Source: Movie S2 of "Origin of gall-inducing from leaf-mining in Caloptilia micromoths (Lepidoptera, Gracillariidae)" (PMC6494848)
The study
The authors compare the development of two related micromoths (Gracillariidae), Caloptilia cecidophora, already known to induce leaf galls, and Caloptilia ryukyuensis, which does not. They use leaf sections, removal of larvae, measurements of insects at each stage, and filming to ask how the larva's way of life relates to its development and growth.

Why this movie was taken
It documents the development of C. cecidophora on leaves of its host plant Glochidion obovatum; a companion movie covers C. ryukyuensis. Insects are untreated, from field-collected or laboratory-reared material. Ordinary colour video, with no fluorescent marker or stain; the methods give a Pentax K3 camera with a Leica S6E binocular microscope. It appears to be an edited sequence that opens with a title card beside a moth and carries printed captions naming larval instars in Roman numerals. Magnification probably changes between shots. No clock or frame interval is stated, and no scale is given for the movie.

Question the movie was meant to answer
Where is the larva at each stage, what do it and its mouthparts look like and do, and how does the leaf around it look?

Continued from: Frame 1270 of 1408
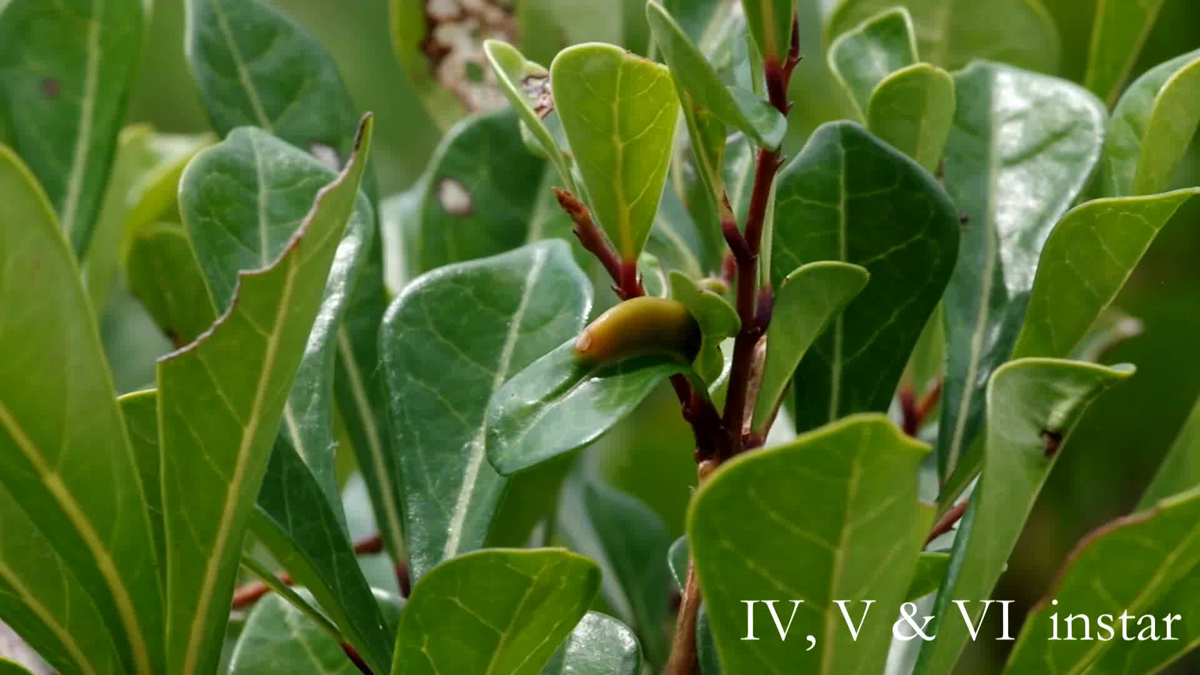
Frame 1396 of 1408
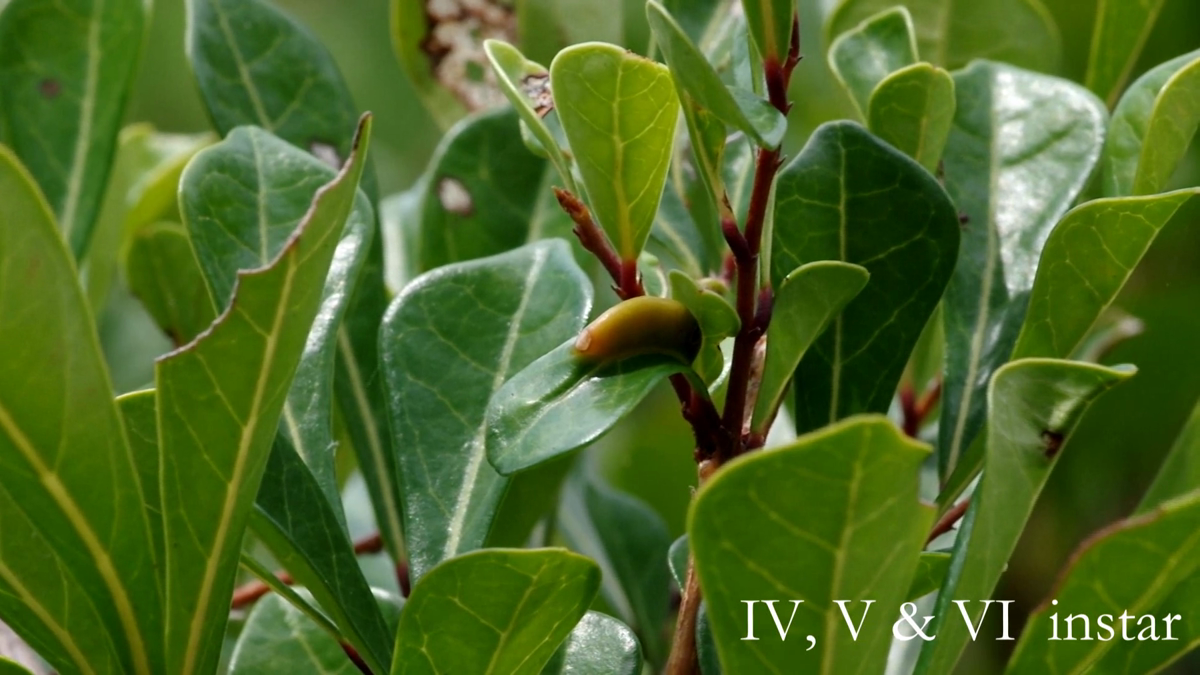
The gall did not visibly change: its capsule keeps the same swollen outline at the base of the blade, and neither an opening nor an emerging larva appears. The slender leaves and stem around it sway very slightly and the gall even less, so this is a live view in nearly still air. The lack of gall movement says nothing firm about whether a larva is active inside. Growth by cell division and enlargement would in any case be too slow to see here.

The pale ringed spot keeps its shape and place on the gall, which makes a passing glint unlikely and leaves an exit window as the best reading, with a scar as the alternative. The caption places the fourth to sixth instars within this one structure, implying that the larva completes its later growth enclosed by plant tissue, which probably supplies both food and shelter. With the wall unopened, though, their mouthparts, their feeding and the gall's inner cells remain unseen.

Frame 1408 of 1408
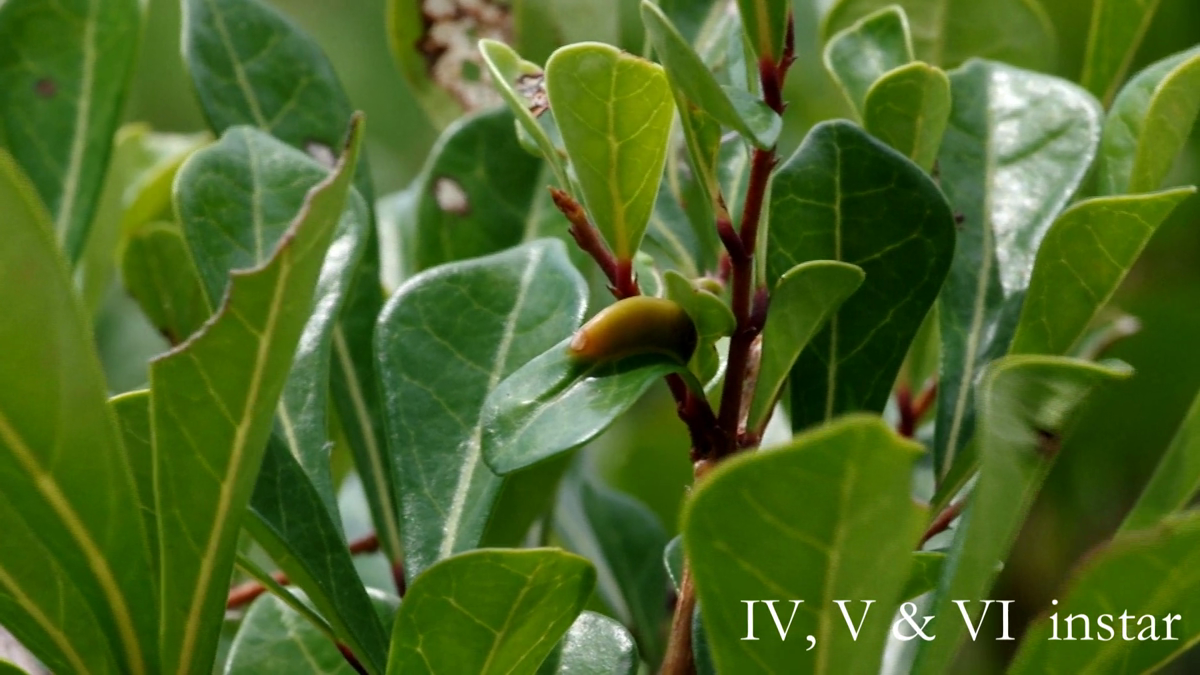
The gall stays closed and unchanged to the end of the film, with the late-instar larva presumably sealed inside. The whole view shifts sideways, and nearby leaves sway a little more than the galled shoot, so a breeze or a nudge to the camera is the likely cause. The capsule keeps its shape and its place on the blade, with no sign of twitching, opening or emergence. A larva could still be feeding inside, since such small movements would hardly shake a thick wall.

Across the film, the larva goes from a flat, legless-looking miner in instars one and two, moving only its head, to a legged third instar that swings its head and thorax widely in a roomier cavity, and the captions then place instars four to six in a gall. The body change is therefore seen before an obvious gall. The film skips how the gall grew, and the jaws, actual feeding, dividing leaf cells and pupation were never shown.

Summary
*Caloptilia cecidophora* begins larval life inside the leaf blade and ends this film enclosed in a gall. After a title showing the adult (frames 1–64), the first instar (82–241) and second instar (244–436) lie flattened and legless-looking beside veins in unswollen tissue. The trunk does not advance, but the head turns and tilts in both instars. This species is reported to take nutrients from epidermal cells up to the second instar (PMC6812778), which fits but was not seen directly.

The third instar (439–1267) has a caterpillar-like body with thoracic legs and probable prolegs. It braces its rear and swings its head across a roomy space beside the thick vein. At the top of each lift the covering beyond the head glints, as if pressed from below (592–769). In the transmitted views it crosses the clear strip repeatedly (778–922), then touches or nearly touches the green margin five times in a regular rhythm (925–1102). One end bobs at a similar pace in a cavity lined by rounded cells (1111–1267). Body-wall muscles acting on a fluid-filled trunk probably drive this.

A closed gall then appears, captioned instars four to six (1270–1408), implying local leaf growth during the omitted interval. Cuts join different views and perhaps individuals, so these frames give order but not developmental time.

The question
The movie answers it partly. Location is the clearest part: instars one and two appear to be within the blade (82–436), the third occupies a covered cavity beside a thick vein (439–1267), and the caption places instars four to six at the gall (1270–1408), though no larva is visible there. Body form changes clearly between the second instar (328) and the third (592). Mouthparts are only partly answered: a dark head tip moves within the mine in early instars and visits the cavity margins in the third, but no mandible shape or bite is seen. The leaf looks flat at first, with a duller track behind the second instar that is probably its mine. It then has a cleared strip with ragged or cell-fringed walls (778–1267), then a swollen capsule. Gall initiation and the moults fall in cuts. Other work dates gall induction to a tentiform mine in the third instar (PMC12895181).

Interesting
First, rounded, smooth cells protrude into the third-instar cavity (1111–1267). They could be callus beginning the gall, which matches the reported timing (PMC12895181), or just mesophyll exposed by feeding. Confidence is moderate. Serial sections with a DNA-synthesis label, compared with mechanically opened leaves, would separate these.

Second, the third instar's head movements are rhythmic: five visits to one margin at near-equal intervals (925–1042), with the margin unchanged, and a similar beat at 1111–1267. The rhythm is measured; its purpose is a guess. Silk-laying to shape a tentiform mine and grazing both fit, and in the companion movie third instars of *C. ryukyuensis* lie among fine shining strands that look like silk. High-magnification filming under dim infrared light, silk staining and gut-content examination would test it.

Third, the third-instar cavities border a thick vein, and the gall sits near the leaf base while the rest of its blade stays thin (439–1408). Galls of a related species on *Glochidion* also usually lie near the midrib (PMC12895181). Vein-side tissue may supply more nutrients or respond more readily. Confidence is low with so few leaves. Mapping mines and galls on many leaves, then moving larvae to other sites, would test it.

